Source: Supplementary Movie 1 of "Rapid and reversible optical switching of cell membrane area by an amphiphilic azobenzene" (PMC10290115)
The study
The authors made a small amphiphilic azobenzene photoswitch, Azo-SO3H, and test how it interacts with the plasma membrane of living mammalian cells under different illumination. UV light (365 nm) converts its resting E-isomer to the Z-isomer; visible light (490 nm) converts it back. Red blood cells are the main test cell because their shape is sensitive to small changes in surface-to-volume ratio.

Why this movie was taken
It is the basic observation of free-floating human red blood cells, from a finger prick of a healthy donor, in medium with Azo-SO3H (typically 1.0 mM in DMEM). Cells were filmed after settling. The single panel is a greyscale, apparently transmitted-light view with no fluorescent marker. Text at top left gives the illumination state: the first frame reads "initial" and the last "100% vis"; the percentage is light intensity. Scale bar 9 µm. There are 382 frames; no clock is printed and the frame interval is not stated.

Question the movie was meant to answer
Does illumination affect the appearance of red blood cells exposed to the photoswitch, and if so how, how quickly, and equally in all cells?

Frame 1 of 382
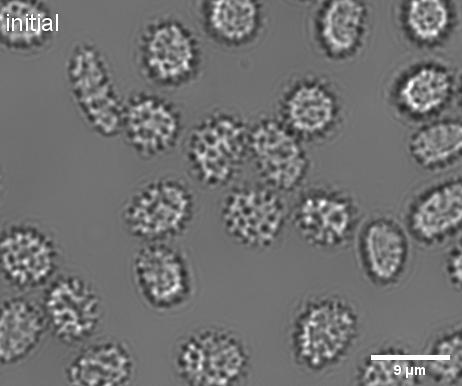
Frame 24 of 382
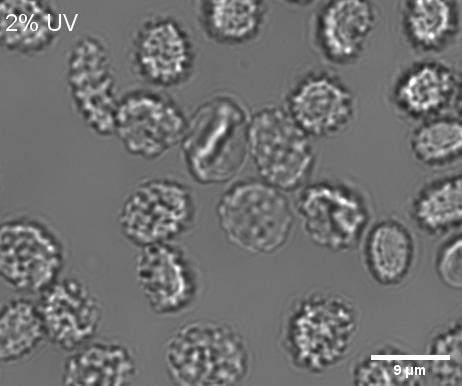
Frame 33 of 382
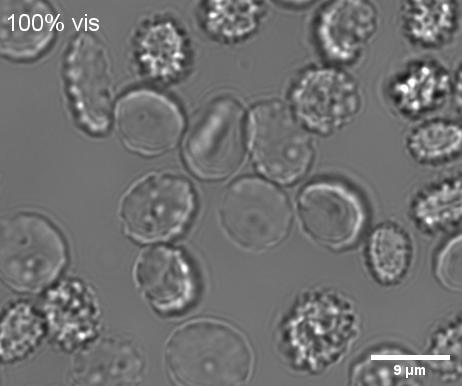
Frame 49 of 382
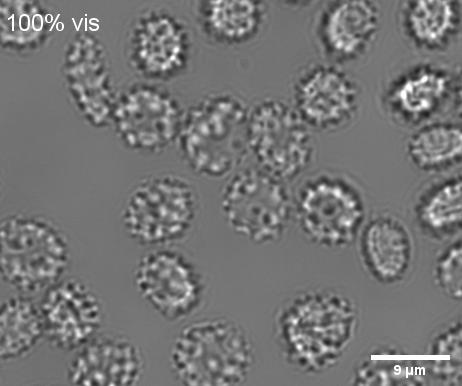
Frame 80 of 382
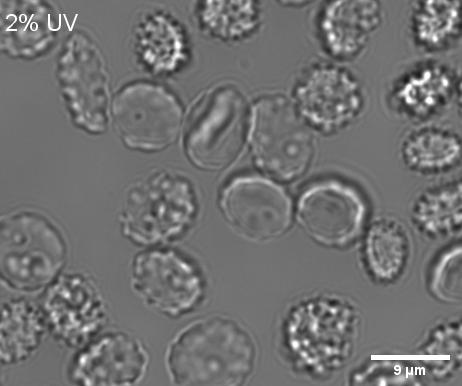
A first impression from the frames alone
One compact echinocyte is progressively remodelled over the cycles instead of returning to its starting state. Seen: at frame 1 this cell is small (about 6 µm), very contrasty and finely spiculated. Early UV does not flatten it but breaks it into a few coarse bright lobes (33, 44, 88, 98). Visible light makes it compact again at 120-137. Later it no longer becomes so compact: it is wider and paler at 225-241 and 281, and at 305-382 it is an evenly spiculated cell of about 7 µm or more. Established: echinocytes form a series from crenated disc to compact spheroechinocyte. Inference: repeated switching, or slow loss of photoswitch or change in volume, moved this cell down the series, while most neighbours cycle between nearly the same two states. Lasting change in an extreme cell would be hysteresis that a simple two-state switch does not predict.

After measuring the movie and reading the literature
One crumpled red cell opens once, then stays wider
A very crumpled red blood cell does end the light cycles wider and paler, but in one step during the third UV exposure, when it opens or tips over, and many neighbours also drift, so one movie cannot show a lasting memory of the cycles.

What cannot be tested comes first: there is no uncycled control, no measure of volume or height, and only one such cell. The claim of a progressive change came out against.

A red cell crowded with amphiphile crenates; one with little spare surface should be hardest to flatten when the amphiphile leaves. The upper-right cell starts that way. Early UV does not make it a disc but folds it into coarse bright lobes, central texture rising from 31 to 55 and then, next cycle, from 39 to 67. Visible light makes it compact again after the first two cycles.

Then it changes. Eleven frames after half-recovery its projected area is 38.0, 38.6, 47.4, 47.1, 46.0 and 45.9 µm² in the six visible phases. Most of the difference arises between the second and third. Hand-set boxes make the absolute values rough, and phase 2 already reaches 42 by its end, so the step is not perfectly sharp. During the third UV exposure, frames 150-165, a smooth pale flap opens beside the persisting lobes. That is what a folded cell opening, or a tilted cell tipping down, should look like; a single focal plane cannot separate them. This exposure is also the first above 2% UV, so dose is a further confounder. Some of the first reader's frames (225, 305, 358) are UV shapes under a visible label, since shape trails the label by 14-15 frames.

The neighbours are not a fixed baseline either. At matched recovery, 7 of 10 measured peers grew about 5-23% between the first and last phase and 3 of 10 did not; pixel contrast fell in 8 of 10 and rose in 2. At the longest visible phase, only 6 of 10 exceeded their starting size by more than 5%. Some of that drift is unfinished recovery, because several cells were still shrinking 40 frames after half-recovery. Two peers kept size and contrast, so uniform focus drift is not enough.

My reading is one opening or tipping event in one cell over a milder drift in many. Loss of photoswitch, swelling and true memory are inference only.

The source paper reports reversible switching without fatigue and unequal responses, which it links to surface-to-volume differences, with no per-cycle trend for free cells. The nearest independent paper opened, on ibuprofen, also finds recovery that depends on how far crenation has gone. What is left as new is small: one cell's one-step change. Constant UV dose, an uncycled field and volume imaging would decide it.

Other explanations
1. Shared drift only (about 15%). For: 7 of 10 peers grew at matched recovery and the target's +21% lies inside their range. Against: 3 of 10 did not grow, and the target changed mainly in one step that peers lack.

2. Progressive, cycle-driven hysteresis of this cell, as the first reader proposed (about 10%). For: the early shape never returned after phase 3. Against: no growth over phases 3-6 (47.4, 47.1, 46.0, 45.9); a single cell; dose rose with cycle number.

3. Unfinished visible recovery (about 10% as main cause; a real contributor in peers). For: in phase 4 some peers still shrink at 40 frames (52.5 to 44.1, 50.6 to 40.8). Against for the target: phase 4 only falls from about 47.5 to 45-46.5 over 32 frames, and phase 1 was already at 38 by +11.

4. Focus or segmentation artefact (about 5% as the whole). For: contrast loss, boxes cutting neighbours. Against: two peers keep contrast (41 to 37, 44 to 41) and area, and the change in form is visible directly. Local tilt or height change is not excluded and is part of the main explanation.

5. Photodamage or swelling: not tested.

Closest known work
PMC10290115 (source, opened): reversible switching and unequal response of free red cells. Left over: the one-step change of this cell and the drift in 7 of 10 peers are not described there.

PMC10288613 (opened at keyword passages), nearest independent paper: holotomography of red cells in ibuprofen; low-dose crenation reverses over about 20 min (diameter 7.39 to 6.57 to 7.87 µm), while high-dose spheroechinocytes do not recover. Same: single cells followed along the echinocyte series under an amphiphilic anion, with recovery depending on extent. Differs: drug exposure, not light cycles.

Not opened, listing only: PMC10625111 and PMC6096984 (light-driven area change in azobenzene-containing vesicles), PMC6474605 (echinocyte model).

Searches on shape memory, history dependence and repeated transformation listed no paper on cycle-to-cycle change.

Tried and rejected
Automatic tracking, region tracking and polar contours lost the target or merged cells; their target areas were rejected. My earlier reading, that the target simply shares a steady drift, was narrowed after the matched-time test showed most of its change in one step. Spicule counting was not attempted because spicules overlap in one focal plane. No exact duplicate frames were found, but there are abrupt single-frame jumps (e.g. 200, 282); a further check around them was lost to truncated output. The frame interval is unknown, so times are in frames.

